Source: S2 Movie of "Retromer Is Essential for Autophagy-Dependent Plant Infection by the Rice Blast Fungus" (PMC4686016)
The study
The authors delete genes for the retromer, a complex that sorts proteins at endosomes, and examine conidia (spores), germ tubes, appressoria (the infection structures), plant infection and autophagy.

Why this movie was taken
It is the mutant half of a pair; S1 Movie shows the comparison strain, ΔMoatg8 expressing the same RFP-MoAtg8. Here the strain is ΔMovps35, lacking the core retromer protein MoVps35, filmed during infection-related development. Red is RFP-MoAtg8, expressed from the MoATG8 promoter; MoAtg8 is a ubiquitin-like protein used as a marker of autophagosomal structures, and its signal can also be seen in vacuoles. Blue is not explained in the caption; it is probably Calcofluor White, which the methods say was used for cell walls and septa of conidia. Single panel, spinning-disk confocal, 100x objective. The printed clock runs from 0.0 to 158.4 s; scale bar 10 µm. Many frames in the file are repeats.

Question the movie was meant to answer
Where is RFP-MoAtg8 in cells without MoVps35, what kinds of structures does it label, and how do they behave over time?

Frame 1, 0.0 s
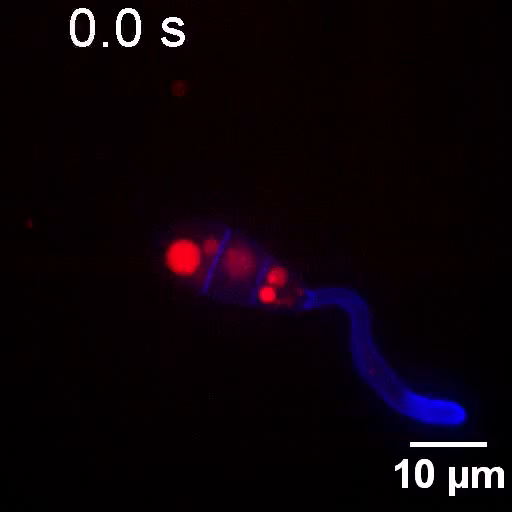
This is a germinating rice blast conidium: three cells separated by two septa, with a germ tube growing from the tapered apical cell. The wall dye, probably Calcofluor White, is strongest over the last stretch of the tube, which fits newly laid, chitin-rich wall at the growing end. The tip has not swollen into an appressorium.

In wild-type *Magnaporthe*, autophagy breaks down the conidium's contents as the appressorium matures, and infection depends on this. MoAtg8, bound to lipid, helps build autophagosomes, which then fuse with vacuoles. Retromer works on a neighbouring route, retrieving cargo such as receptors from endosomes. The movie asks where RFP-MoAtg8 goes when the core subunit MoVps35 is missing.

At this moment, all three conidial cells hold RFP-MoAtg8 in round, evenly filled bodies, from about 2 µm up to 4–5 µm in the basal cell. Typical autophagosomes are under or around 1 µm, so these are more probably vacuoles, where RFP can persist because it resists degradation. Their unequal brightness may reflect different loads or focal depth. Only a few faint small spots, near the tube neck and within the tube, could be autophagosomes. One frame cannot tell whether delivery is continuing or the signal simply accumulated earlier.

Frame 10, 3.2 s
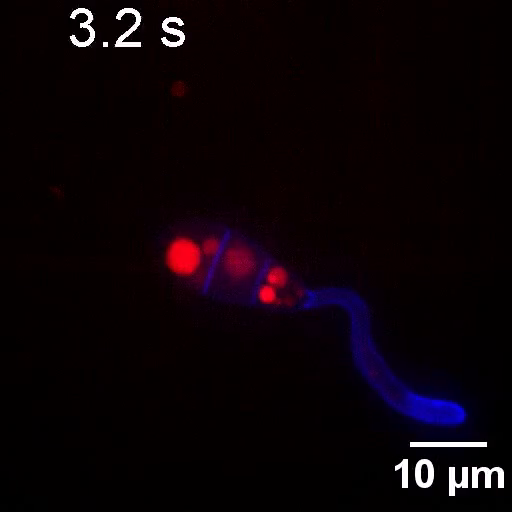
The conidium's large RFP-MoAtg8 bodies hold still over these 3 s. Those in all three cells keep their places, sizes and relative brightness, and the two that lie side by side in the apical cell remain separate, with no sign of fusion. That steadiness suits vacuoles packed into a small cell, which would be too bulky to drift far in seconds, but so short a stretch cannot show whether cargo is still arriving.

The small bodies are the only ones that seem restless. Near the tube neck, the faint spots shift slightly against one another without joining the large bodies. The single spot in the germ tube, about 15 µm from the neck, creeps by no more than about 0.1 µm and shows no clear loss of marker. Jostling in the cytoplasm or small changes of depth would explain this as well as transport. The tip does not measurably advance, as expected for hyphal growth over seconds.

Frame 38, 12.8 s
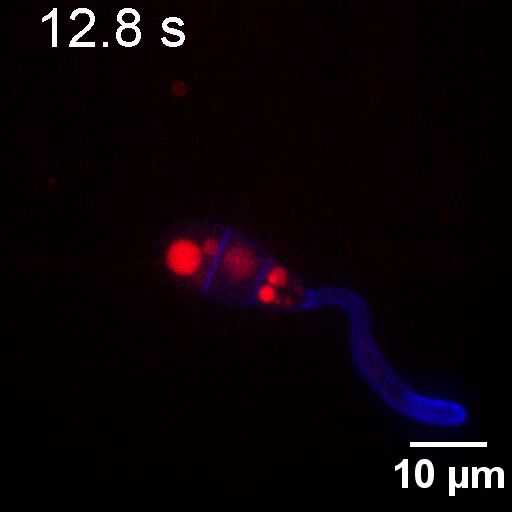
The RFP-MoAtg8 compartments stay stable for nearly 10 s more: no large body in the three cells visibly fuses, divides or changes size, and their relative brightness holds. The pair in the apical cell still sit against each other without merging. Contact alone does not make vacuoles fuse. In yeast they must first be tethered and docked, through Rab7 and the HOPS complex, and then joined by SNAREs, which can take minutes, so this does not show that fusion fails without MoVps35.

The small bodies near the tube neck again shift by only a fraction of a micrometre and remain beside the large ones. That looks more like confined jostling than directed transport, and none is seen delivering its contents. If they are autophagosomes, they may be waiting to fuse, but small vacuoles are equally possible. The faint spot in the germ tube also persists, about 15.5 µm from the neck, having crept only about 0.3 µm toward the tip, so it behaves like a parked organelle rather than one in transport. The tip has not measurably advanced.

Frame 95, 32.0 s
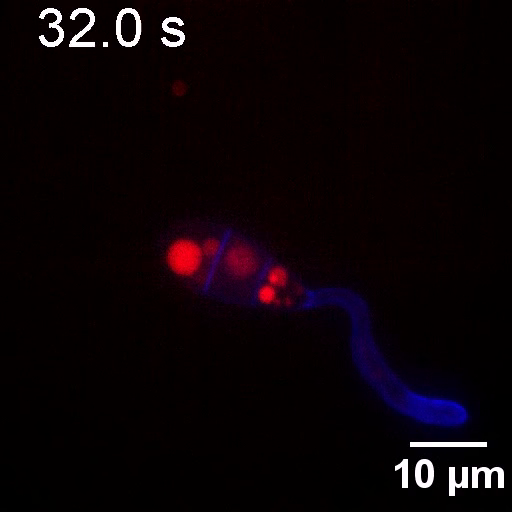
The RFP-MoAtg8 compartments remain essentially unchanged for another 19 s. The filled bodies in all three cells stay distinct, and the apical pair still touch without merging. The small bodies beside the tube neck shift only slightly, no new spot clearly forms, and none visibly empties into a larger body. In yeast an autophagosome takes several minutes to build, so half a minute without a new one cannot show that the ΔMovps35 cell has stopped making them. It does suggest that most concentrated marker sits in long-lived compartments, in keeping with vacuoles.

A faint RFP haze surrounds the small bodies in the apical cell, probably soluble MoAtg8 not yet attached to membrane, though out-of-focus light could contribute. Dark gaps within it may be unlabelled organelles such as lipid droplets, which are abundant in conidia. The germ tube still carries its one faint spot, moving no more than a few tenths of a micrometre about the same place, within weak, diffuse marker. Its tip shows no clear growth beyond a slight positional shift.

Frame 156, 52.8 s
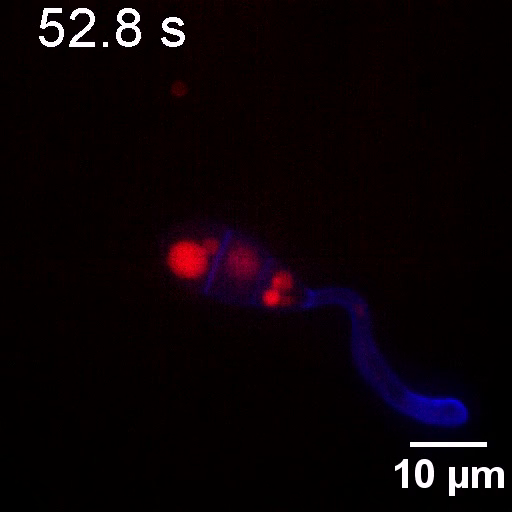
The apical cell changes abruptly around 50–53 s, after half a minute of stillness: the septum behind it bows toward the germ tube and its RFP-MoAtg8 bodies move with it. The septum's far edge advances about 0.9 µm while its near edge stays put, and the apical pair shifts 0.7–0.85 µm the same way without merging. The neck, tube and basal septum move by less than about 0.1 µm, so the spore as a whole has not slid. Pressure in the apical cell and tube has probably fallen below that in the middle cell, whose contents push the septum forward. A change of focus could add to the effect, since the small bodies near the neck blur into a smear at the same moment. The smear is therefore not good evidence that they fused. The basal body also begins to widen slightly.

The old spot in the germ tube creeps nearly 1 µm toward the tip after about 42 s, then disappears as the septum bows. At the same time a small RFP-MoAtg8 body appears at the first bend of the tube, where none was visible just before. It may be an autophagosome or small vacuole swept or carried along the tube, or one that came into focus. Assembly from scratch is unlikely in so short a time.

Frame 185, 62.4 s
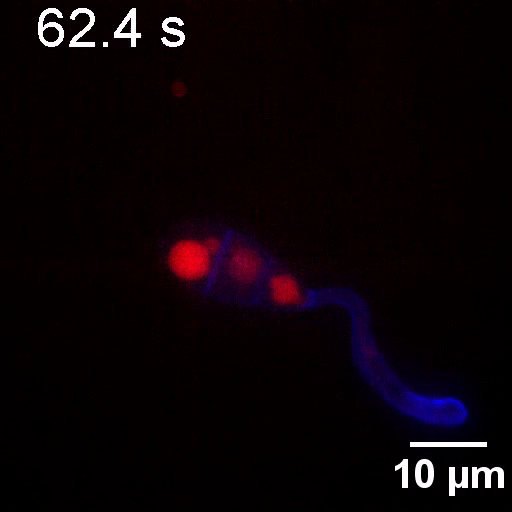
The two RFP-MoAtg8 bodies in the apical cell appear to fuse, so loss of MoVps35 probably does not block fusion between such compartments. They stay distinct until about 58 s, press together, lose their boundary around 59 s and form one body by 60.8 s. Its even brightness lies between those of the two a few seconds earlier, suggesting that their contents mixed. It is about 3.5 µm across, more than the roughly 2.9 µm that two 2.3 µm spheres would pool into. Flattening, uptake of small bodies nearby, swelling with water or a shift of focus could supply the rest, and one plane cannot exclude overlap entirely. Still angular, it may not yet have rounded up. The likely process is vacuole–vacuole fusion; whether autophagosomes deliver cargo normally remains untested. A small tail of marker still points toward the neck.

The small body in the germ tube travels about 5–6 µm toward the tip in roughly 8 s, with a pause near 56 s, and stops by about 61 s. This supports transport along the tube, by motors on the cytoskeleton or by cytoplasmic flow; the bowed septum makes flow a serious candidate. The basal body widens slightly, from about 4.7 to 4.9 µm, while the middle one barely changes.

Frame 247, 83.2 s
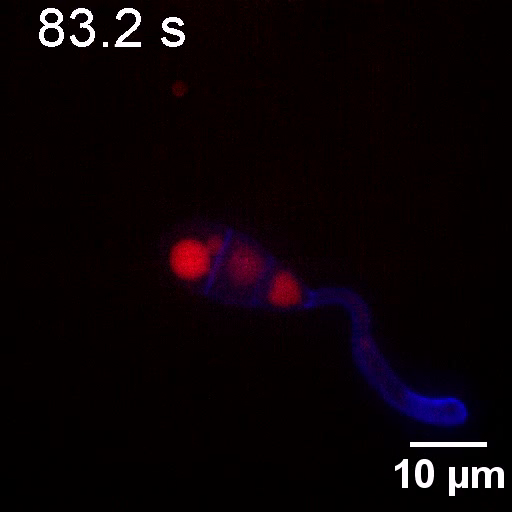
The apical cell's fused RFP-MoAtg8 compartment relaxes into one larger, smoother body, which strengthens the case for true fusion over two bodies overlapping. The two do not reappear, and the marker stays evenly spread. The tail toward the neck is still present near 69 s but withdraws by about 75 s, leaving a blunt wedge about 4 µm across. Its membrane probably relaxed under tension, while the narrow cell may keep it from becoming spherical. That width exceeds what two 2.3 µm spheres would give even if they also took in the small bodies near the neck, no longer distinct. Flattening, water uptake or refocusing must therefore add to it. In the basal cell, a dim small body still touches the bright one without merging, so fusion remains selective or slow. The septum behind the apical cell stays bowed toward the tube.

The germ-tube body stops advancing, then drifts back about 1 µm toward the conidium, mostly after 72 s. Such a reversal suits bidirectional motor transport, but local cytoplasmic backflow could do the same. The tip shows no measurable growth.

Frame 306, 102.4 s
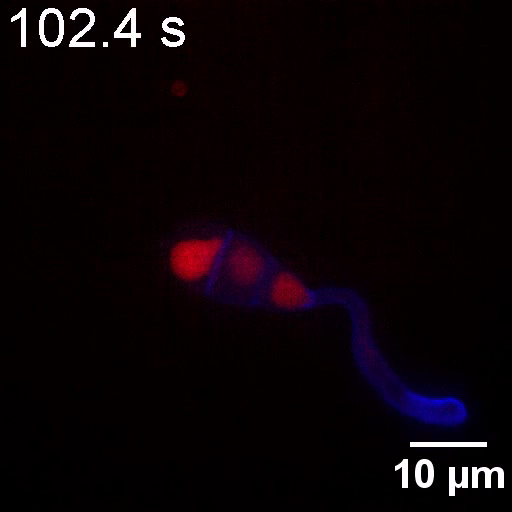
The basal cell now fuses its two touching RFP-MoAtg8 compartments, a second such event in this ΔMovps35 spore. The small dim body stays distinct through 91.2 s, but by 92.8 s it has brightened and a narrow neck of marker joins it to the large one. The neck then widens over about 10 s, leaving a single pear-shaped compartment pressed against the septum.

Contents evened out within about 3 s while the shape relaxed more slowly, as expected when a fusion pore lets soluble RFP diffuse through before the membranes merge fully. This favours vacuole–vacuole fusion: an autophagosome would release an enclosed vesicle, which should not equalise so quickly. Their earlier failure to merge therefore reflects delay rather than incompatibility, and fusion without MoVps35 looks less like an exception.

The apical compartment slides and stretches up to 1 µm toward the neck, perhaps pushed by cytoplasmic flow. The germ-tube body reverses again, moving nearly 1 µm back toward the tip, and grows fainter and more diffuse as it goes, probably leaving focus or dispersing.

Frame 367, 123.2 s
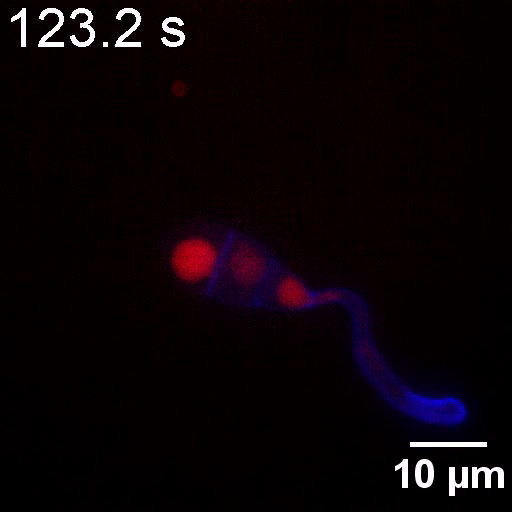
The apical compartment sends a tubule of RFP-MoAtg8 through the neck into the germ tube, behaviour that strongly suggests a vacuole. The protrusion enters the neck at about 104 s, reaches 1.4 µm by 109 s and about 5.6 µm by 120 s, then pulls back to about 4 µm by 123 s. The rounded part left in the spore narrows from about 4.2 to 3.8 µm, so its contents are probably moving outward, though reshaping or a focus shift must contribute, because so thin a tubule seems too small to hold all the lost volume. The earlier slide toward the neck now looks like the lead-up to this. Tubular vacuoles are well known in other filamentous fungi; motors or cytoplasmic flow could be pulling this one, apparently without needing MoVps35. Flow is plausible because the septum behind the compartment bows about 0.6 µm farther toward the tube over the same period. A faint gap at the neck leaves continuity uncertain.

The basal compartment rounds from a pear into a near-sphere about 5.2 µm across, as membrane tension would produce after complete fusion. The dim middle compartment and the tube tip barely change.

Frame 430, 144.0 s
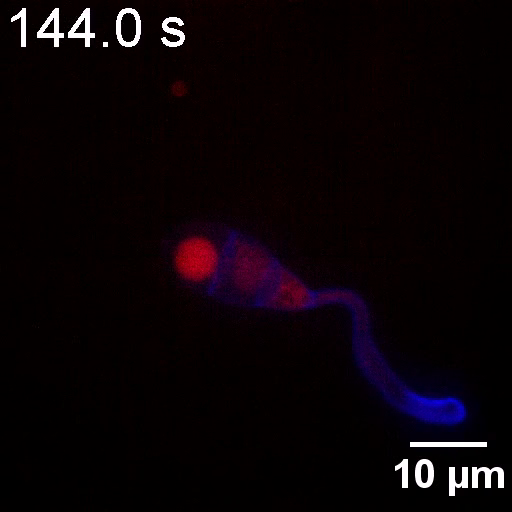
The apical compartment appears to lose its boundary and release RFP-MoAtg8 into the cytoplasm, probably because its membrane ruptured. It holds its rounded shape, with the tubule in the germ tube, for about 13 s, then breaks up between 136.0 and 137.6 s, and by 139 s the tubule has lost its outline too. Weaker marker then fills the apical cell around dark gaps, probably organelles it cannot enter, and extends past the first bend of the tube. Total RFP signal does not fall at that moment, so the marker is redistributed rather than lost from view.

The septum behind the apical cell bulges a little farther toward the tube in the same step, and over the next 5 s the basal septum broadens and the middle compartment is drawn out, while the neck and tube stay in place. A drop in turgor in the apical cell would do this, and would fit the cell dying, although a focus change may contribute. The basal compartment stays sharp and bright, so any rupture is local. Loss of MoVps35 need not be the cause: in the comparison strain's movie (S1), an apical body also releases its marker abruptly, within 1.4 s, and fills the apical cell. Normal conidial cell death and imaging light are both possible in the two strains.

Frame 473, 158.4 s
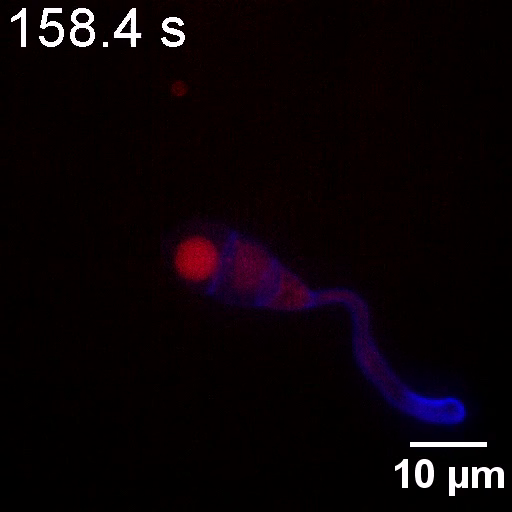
The apical cell does not recover its vacuole: over the last 14 s the RFP-MoAtg8 left there evens out, its dark gaps lose contrast, and weak signal reaches farther down the germ tube toward the strongly stained end. The apical cell dims by about a quarter while the tube 10–15 µm from the neck brightens by half. Soluble protein could diffuse that far in tens of seconds, so this strengthens the case for rupture and release into the cytoplasm. Fragments would more likely look punctate, although very small ones are not excluded. The basal vacuole keeps its sharp edge and is about 5.4 µm across, so its membrane remains intact. The middle compartment stays broad and indistinct behind a septum still bulging into the apical cell, so its changed shape may reflect lost pressure ahead of it as much as focus. The tip neither advances nor swells.

Across the movie, this ΔMovps35 spore holds most RFP-MoAtg8 in large, fusing, probable vacuoles, with few autophagosome-sized spots and no clear formation of new ones. The spore in S1 instead holds many small spots and irregular clusters, including a row along the germ tube. MoAtg8 can therefore probably reach vacuoles without MoVps35, but one spore of each strain cannot settle whether autophagosome formation or MoAtg8 recycling is impaired.

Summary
This germinating ΔMovps35 conidium holds most of its RFP-MoAtg8 in large, filled, round compartments, probably vacuoles, in all three cells. Autophagy normally delivers MoAtg8 to vacuoles, where RFP can persist. Until about 50 s these compartments only jostle. At about 50–53 s the septum behind the apical cell bows toward the germ tube and the apical bodies move with it. The apical pair then fuses (59–61 s). A small body, possibly an autophagosome or small vacuole, travels 5–6 µm toward the tip between about 53 and 61 s, drifts back about 1 µm and later moves tipward again. The basal cell's two touching compartments join at 91–93 s and merge fully over the next 10 s. From 104 to 120 s the apical compartment extends a tubule about 5.6 µm into the germ tube, which then partly retracts. Between 136.0 and 137.6 s the apical compartment loses its outline, and weak marker spreads through the apical cell and tube, probably after rupture. The basal compartment stays intact to 158.4 s. The tip neither measurably grows nor swells into an appressorium.

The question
The movie answers this partly. Location is the clearest part: RFP-MoAtg8 is mainly in bodies about 2–5 µm across, too large for typical autophagosomes and probably vacuoles (0, 32 and 62.4 s). Small spots are few, and none clearly forms, although 158 s is short for that. The comparison spore in S1 instead shows many small spots and irregular clusters, including a row in the germ tube, so the distribution differs, though one spore of each strain may differ in stage too. The large bodies persist, fuse (59–61 and 91–102 s) and form a tubule (104–120 s), so MoVps35 is not strictly needed for these behaviours. Later work found that the protease MoPrb1 fails to reach the vacuole lumen without MoVps35, and that autophagic flux falls without active MoPrb1 (PMC12591164). Slow breakdown could therefore help marker persist in these bodies, but this movie does not test it. It also does not show whether autophagosomes form or deliver cargo normally, or whether MoAtg8 is recycled. That needs many spores and a vacuole marker.

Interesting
First, the septum behind the apical cell bows toward the tube long before the rupture, from about 1.2 µm in apparent width to 2.2 µm at 50–53 s and about 3 µm later, while the tube and neck stay fixed. The apical cell and tube may be losing pressure, pushing vacuoles and cytoplasm forward. Confidence is moderate for the bowing and low for its cause, because focus may contribute. Z-stacks with a membrane marker and a turgor test would help.

Second, the apical vacuole probably ruptures while the basal one survives, and an apical body in S1 releases its marker just as abruptly (112.0–113.4 s on that clock), after its septum also thickens slightly. The event is therefore not specific to loss of MoVps35. Normal conidial cell death or light damage could cause it. Confidence is moderate to high for release and low for cause. A viability dye and lower light, in both strains, would separate these.

Third, the compartments look larger than their parts: the basal one widens from about 4.4 to 4.9 µm by 62.4 s, before its neighbour fuses, and the fused apical one reaches about 4 µm from two bodies of about 2.3 µm. Water uptake is possible, but flattening or refocusing could widen one optical section. Confidence is low to moderate. Z-stacks with a vacuole-membrane marker, under different osmotic conditions, would test it.

